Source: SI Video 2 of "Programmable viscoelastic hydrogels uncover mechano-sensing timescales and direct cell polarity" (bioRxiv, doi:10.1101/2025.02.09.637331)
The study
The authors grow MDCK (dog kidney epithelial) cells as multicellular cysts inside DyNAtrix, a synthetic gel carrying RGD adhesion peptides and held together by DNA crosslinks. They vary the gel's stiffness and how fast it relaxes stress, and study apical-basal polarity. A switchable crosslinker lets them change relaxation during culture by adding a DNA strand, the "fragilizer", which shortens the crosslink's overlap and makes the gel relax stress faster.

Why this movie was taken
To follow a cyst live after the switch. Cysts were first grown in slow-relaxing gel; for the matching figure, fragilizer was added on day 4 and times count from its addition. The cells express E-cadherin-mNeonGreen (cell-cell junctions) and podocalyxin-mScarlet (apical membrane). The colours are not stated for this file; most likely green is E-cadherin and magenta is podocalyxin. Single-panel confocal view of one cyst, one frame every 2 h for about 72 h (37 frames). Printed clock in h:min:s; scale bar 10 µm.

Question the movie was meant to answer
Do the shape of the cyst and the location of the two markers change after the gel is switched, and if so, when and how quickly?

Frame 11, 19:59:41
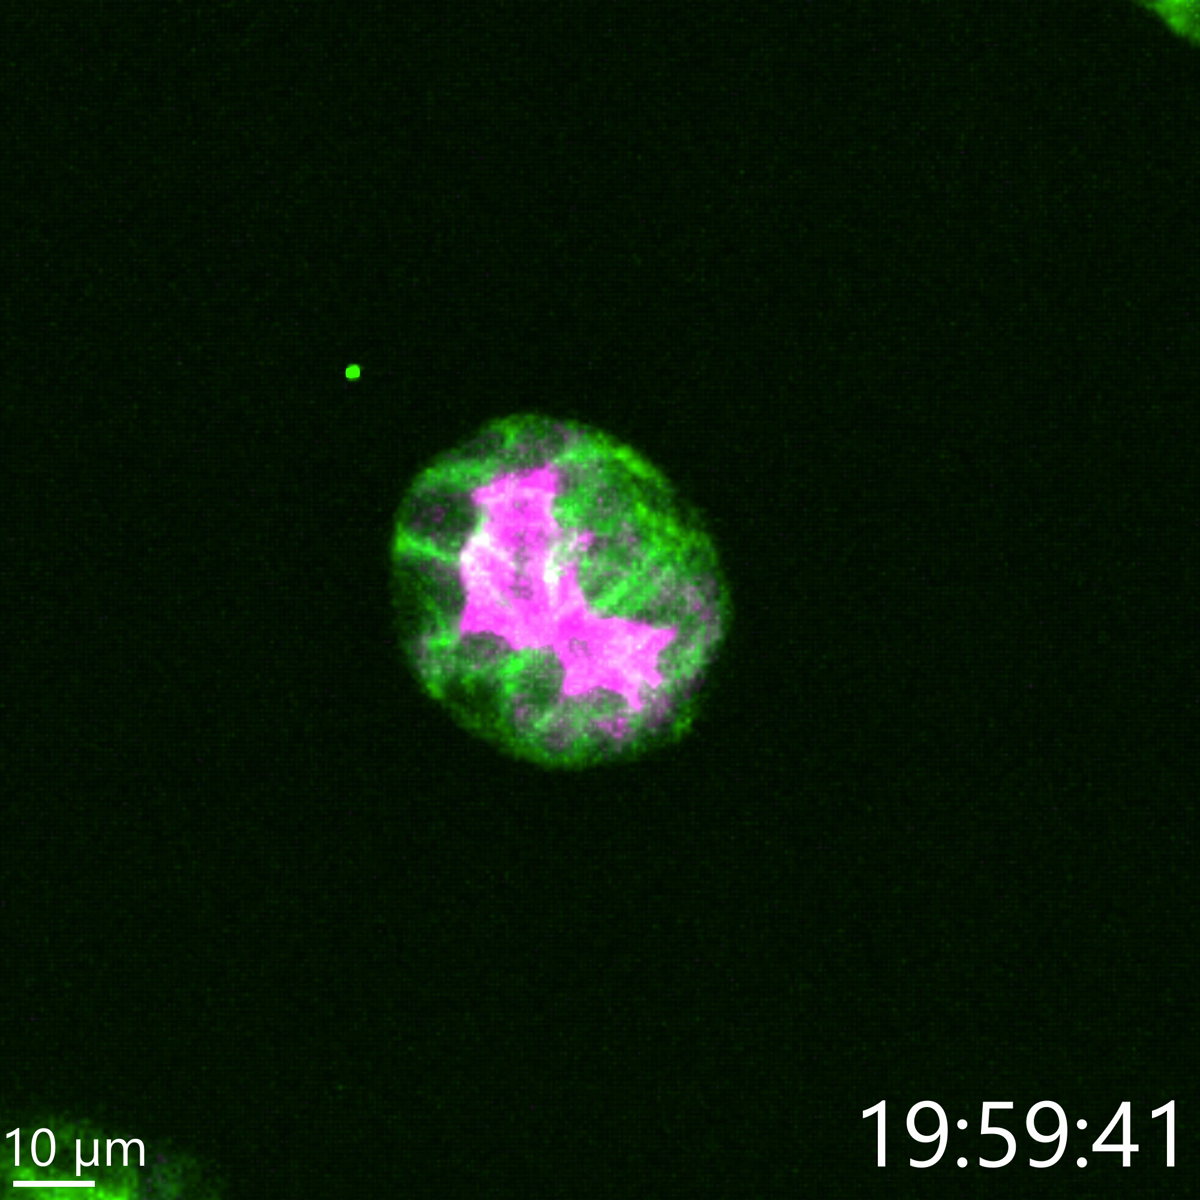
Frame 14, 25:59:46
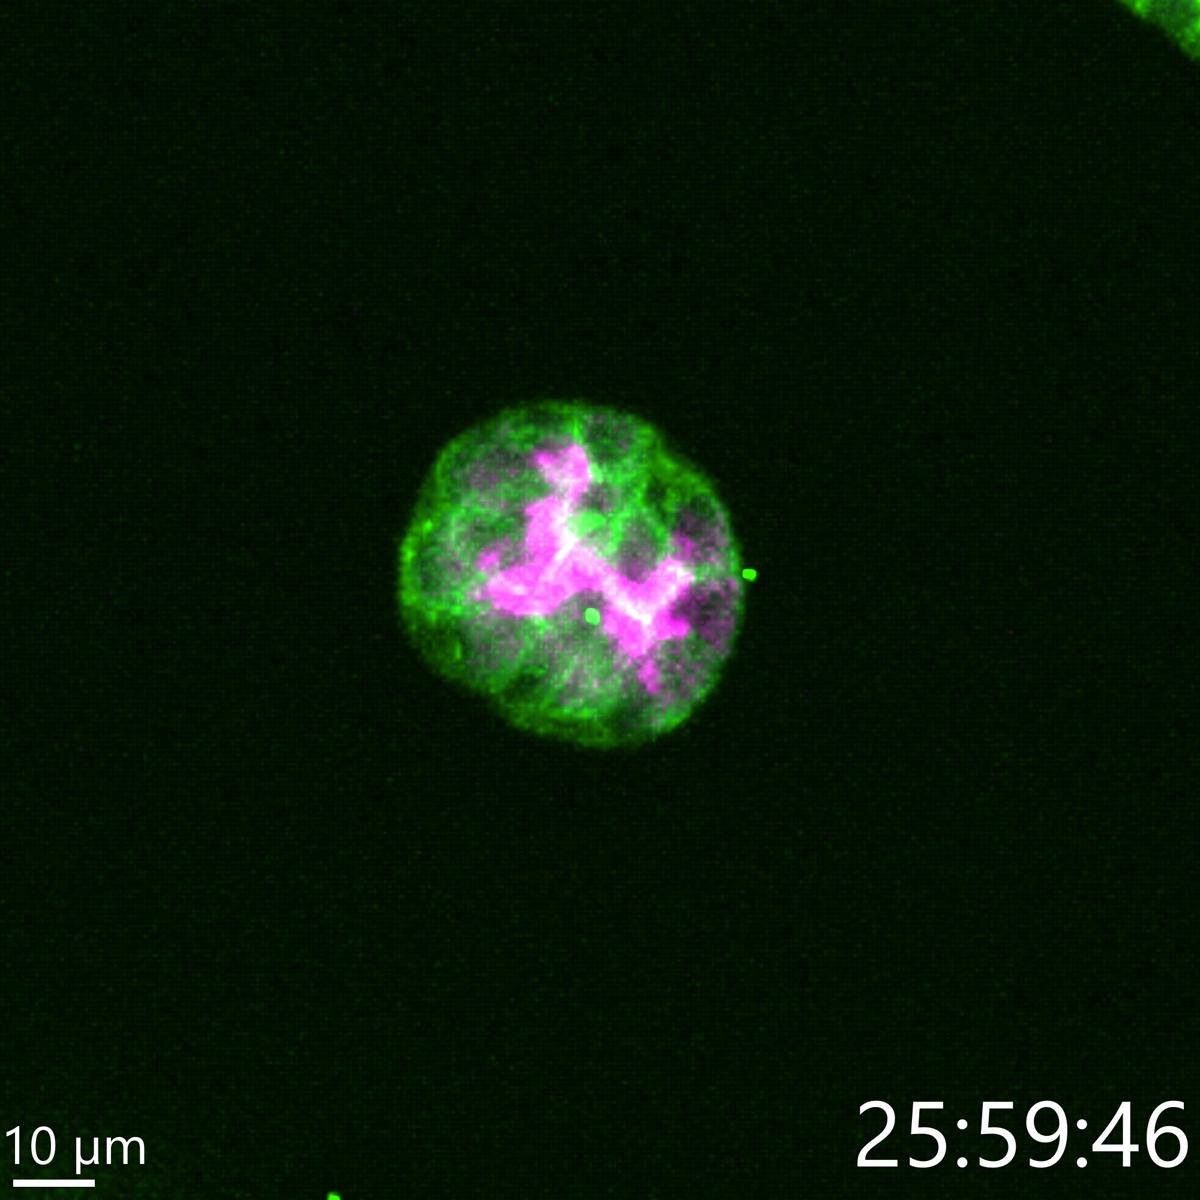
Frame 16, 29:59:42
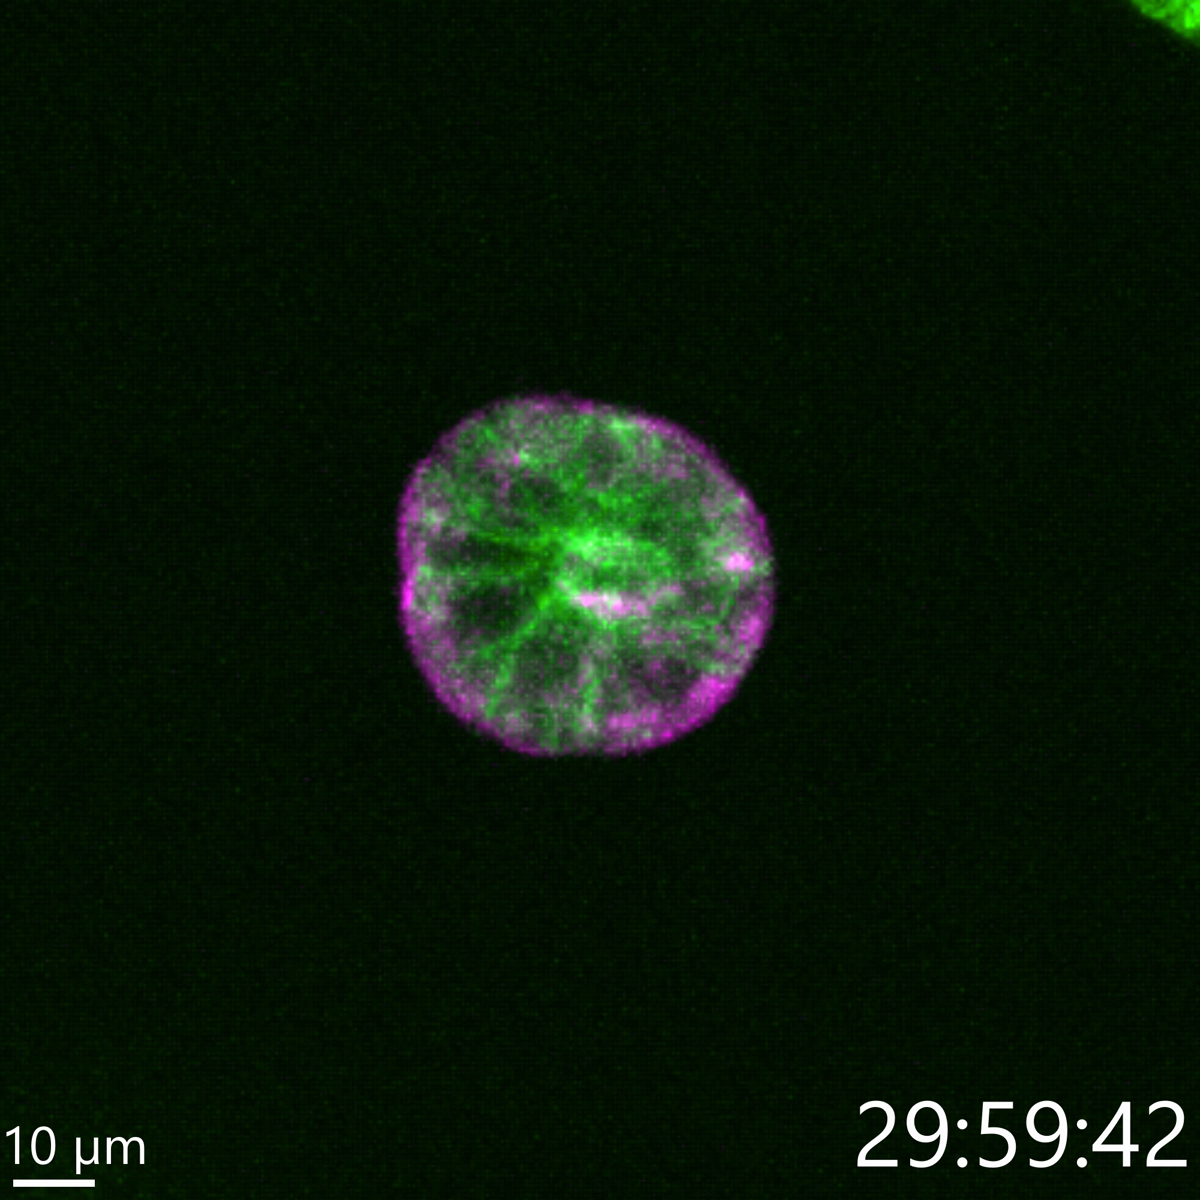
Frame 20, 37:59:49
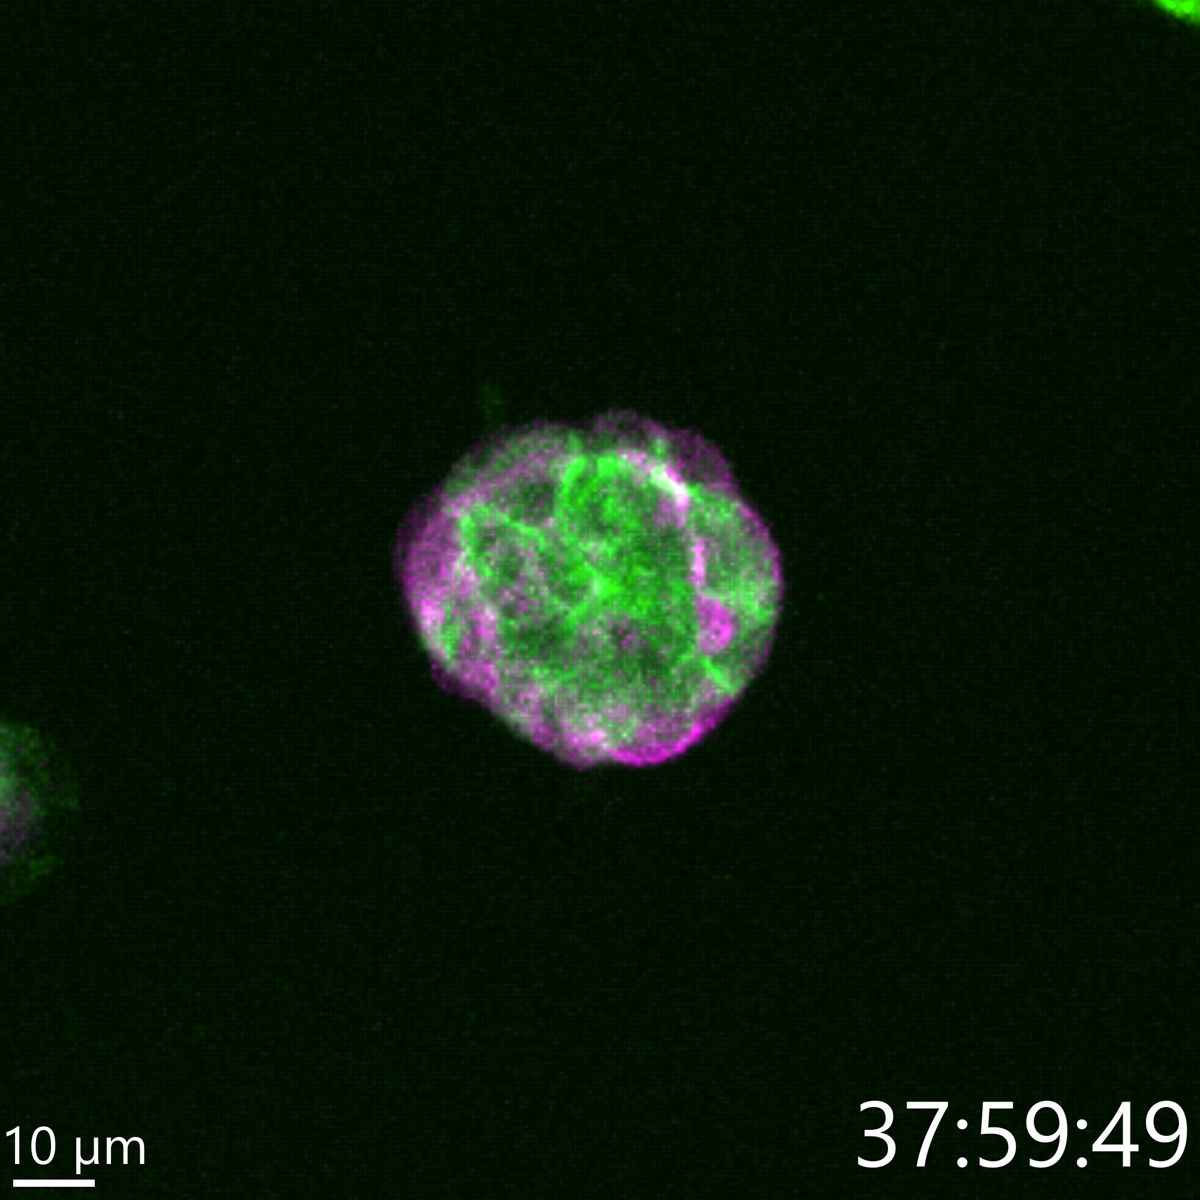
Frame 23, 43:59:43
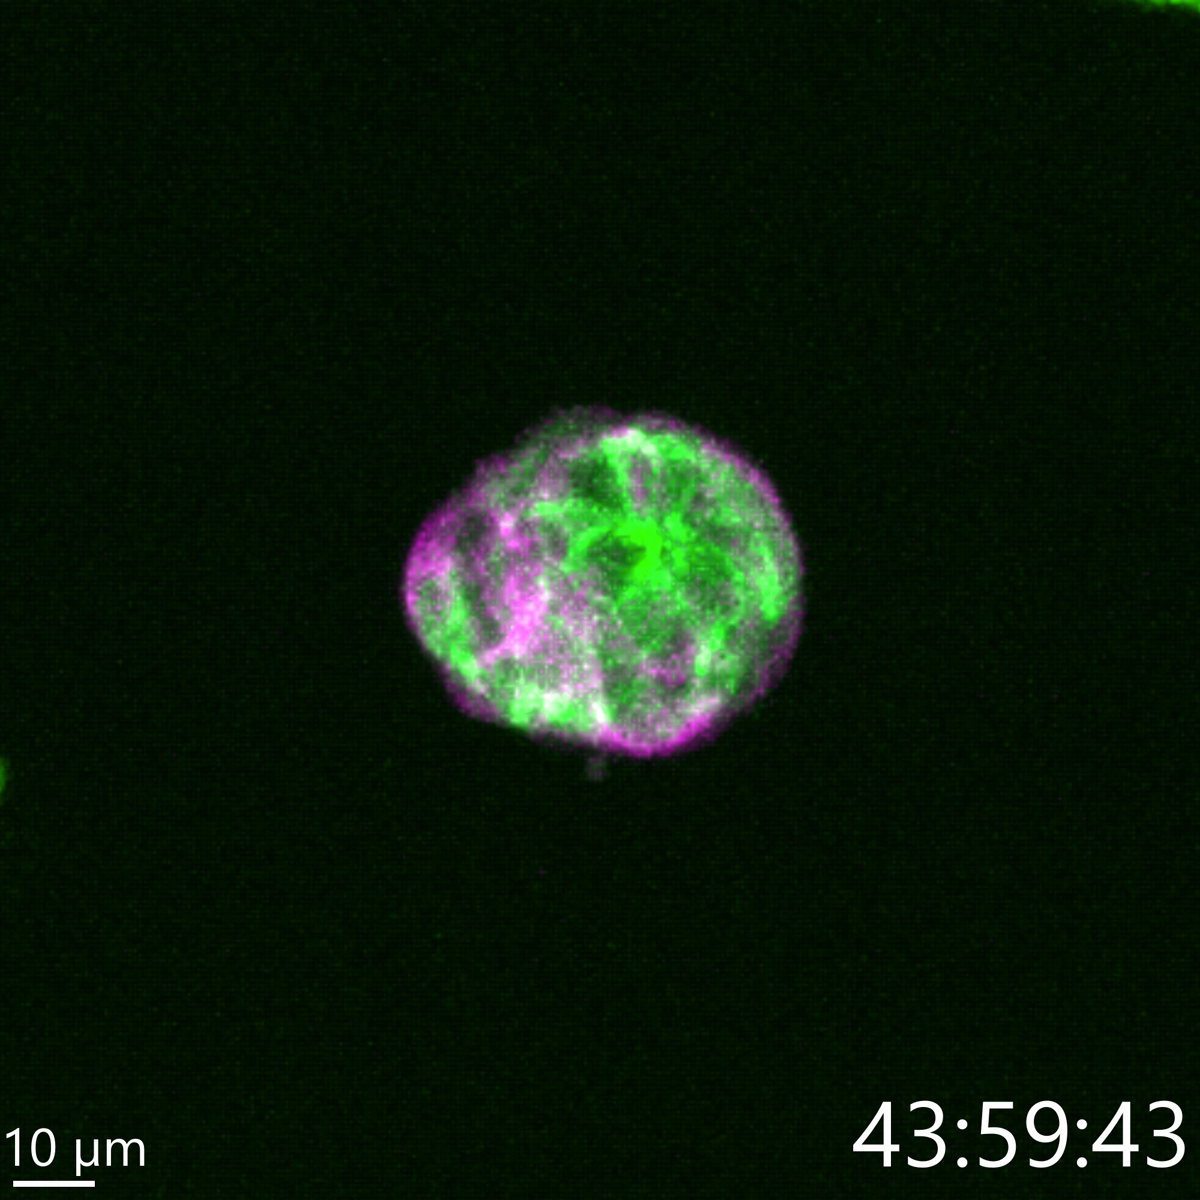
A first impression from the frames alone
A bright podocalyxin spot stays at the same rim position for 4 h after the flip, as a possible scar of a lumen opening. Seen: at 28 h an internal podocalyxin arm reaches the margin on one flank. At 30 h a short bright patch sits just inside the rim at about the same angular position, and at 32 h a compact bright spot lies on the rim there. The notes mention the arm and the patch but do not link them to the later spot. Inference: if this is one structure, it could be a narrow channel where the folded lumen broke through and then closed, or a last piece of old apical surface being drained to the outside. This competes with the cell-by-cell route; both could act, with a small breach equalising lumen pressure or exposing apical receptors and triggering the general switch.

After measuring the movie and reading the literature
Bright apical-marker spot near edge during cyst flip
In one kidney-cell cyst turning inside out, bright patches of the inner (apical) marker lie near the same point of the outer edge in three frames over four hours, but this alignment could be chance and nothing in the two movies shows that the inner cavity opened there.

What is untested comes first. Whether the arm, patch and spot are one structure cannot be shown: there is no z-stack, cells cannot be followed between frames 2 h apart, and a chain this tight arises by random rotation with p = 0.15 (0.03 only if the two largest patches per frame are chosen). Whether the lumen opened cannot be tested without a tracer or junction stain.

The signals themselves are real, in 3 of 3 named frames of the one cyst. At 28 h a podocalyxin arm of the folded lumen comes close to the right flank; at 30 h a 4.5 µm² patch lies at +5° and at 32 h a 3.9 µm² spot at +4°, its centre moving from 4.6 to 2.5 µm deep. It is gone at 34 h. Debris specks occur, but are narrower and far brighter when fitted.

Several results count against a special site. A left-flank patch with no lumen arm beside it also persists for 2 h. Another remnant near the centre disappears between 30 and 32 h with no visible route to the rim. Equally bright patches turn up elsewhere later.

SI Video 1, the only other movie, gives partial support: in its flip frame one internal podocalyxin body is joined to the rim by the brightest of 24 radial lines, a rod lies nearer the rim 2 h later, and a rim patch appears in that sector after another 2 h. Yet its largest internal piece stays inside. So a local exit is possible for one fragment in each of two cysts, not for lumen membrane in general.

A breach that triggers the flip is weaker. In the main movie lumen podocalyxin was at least 5.5 µm from the edge in 14 of 14 earlier frames, which fits; but new rim podocalyxin is faintest beside the arm and brightest opposite, and in Video 1 bright podocalyxin lay within 3.8 µm of the edge in 22 of 23 frames before its flip.

The paper prints the 28 h and 32 h frames in Fig. 4g without comment on the spot and reports a flip in under 2 h. The nearest opened paper, PMC13405224, already proposes that MDCK eversion starts with local breaks in adhesion, and laser ablation triggered it in 4 of 5 cysts. What would be new is a local exit of old apical membrane under matrix relaxation alone; I put that at 15%. Dextran in the gel, with z-stacks every few minutes around the flip, would decide.

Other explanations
1. Unrelated patches during general podocalyxin relocation, about 35%. For: p = 0.15, left-flank patch, similar bright patches elsewhere later, low texture correlation. Against: near-rim patches recur at the same angle in the next frame somewhat more than chance (0.20 against 0.09 at 5°, 0.31 against 0.17 at 10°), which allows short-lived persistence but equally makes the spot less special.

2. True breach that starts the flip, about 15%. For: in the main movie, proximity coincides with the flip (14 of 14 earlier frames at least 5.5 µm away); wall breaks trigger eversion elsewhere. Against: at 28 h new rim podocalyxin is brightest opposite the arm (108-124 at -180/-170°) and faintest beside it (30-35 at -40 to -20°), though 2 h sampling could hide spread. In Video 1 bright podocalyxin lies within 3.8 µm of the edge in 22 of 23 frames before the flip (mask less reliable, neighbour touching), so proximity is not sufficient. Video 1 keeps an inner lumen after the flip. Tracer entry and junction stains, the decisive tests, cannot be run here.

3. Debris speck in f17, about 5%: wrong fitted width.

4. Projection overlap or focus change: not excludable, z handling of the movies not found in Methods; may combine with any of the above.

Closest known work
Nearest, opened: PMC13405224, MDCK and Caco-2 spheroids evert on RhoA activation; it proposes local breaks in cell-cell adhesion, lumen collapse, then collective migration, and laser ablation everted 4 of 5 wild-type cysts. Same: MDCK cysts, apical-in to apical-out, local break as a possible start. Differs: drug or laser trigger, laminin-dependent, Matrigel; no podocalyxin fragment followed live in the passages read. It cites Narayanan 2023, not found and not opened.

PMC6391775, opened: enteroids evert as a unit and expel lumen contents; cites earlier MDCK reversal by protein and organelle migration between poles. Different cells and trigger.

PMC8016639, opened: MDCK podocalyxin-GFP imaging, reversed polarity without soluble matrix; no breach in the passages read.

PMC11609601, abstract only: apical endocytosis and redelivery at the two-cell stage, opposite direction.

Left as new, if real: a local exit of old apical membrane when only matrix relaxation is changed.

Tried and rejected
Speck artefact for f17: rejected on fitted width; raw edge steepness inconclusive. Random-rotation test of the three-frame chain: did not exclude chance (p = 0.15; 0.03 only with a post hoc restriction). Rotation tracking by polar correlation: too weak (0.15-0.57) to align cells. Spread of rim podocalyxin from the arm site: came out against, minimum beside the arm. Proximity as a trigger: fits the main movie, fails in Video 1. Video 1 rim profile as proof of local delivery in f24: not specific, 95-101 at -40 to 0° but also 95-96 at 120-140°. Minimum-intensity line for the Video 1 stalk: failed, the line ended outside the cyst; median radial comparison used instead. Sudden shrinkage as a sign of emptying: main 1509, 1441, 1492, 1674 µm² in f13-16, Video 1 1589, 1405, 1885 in f22-24; masks change with the marker switch, so not used.

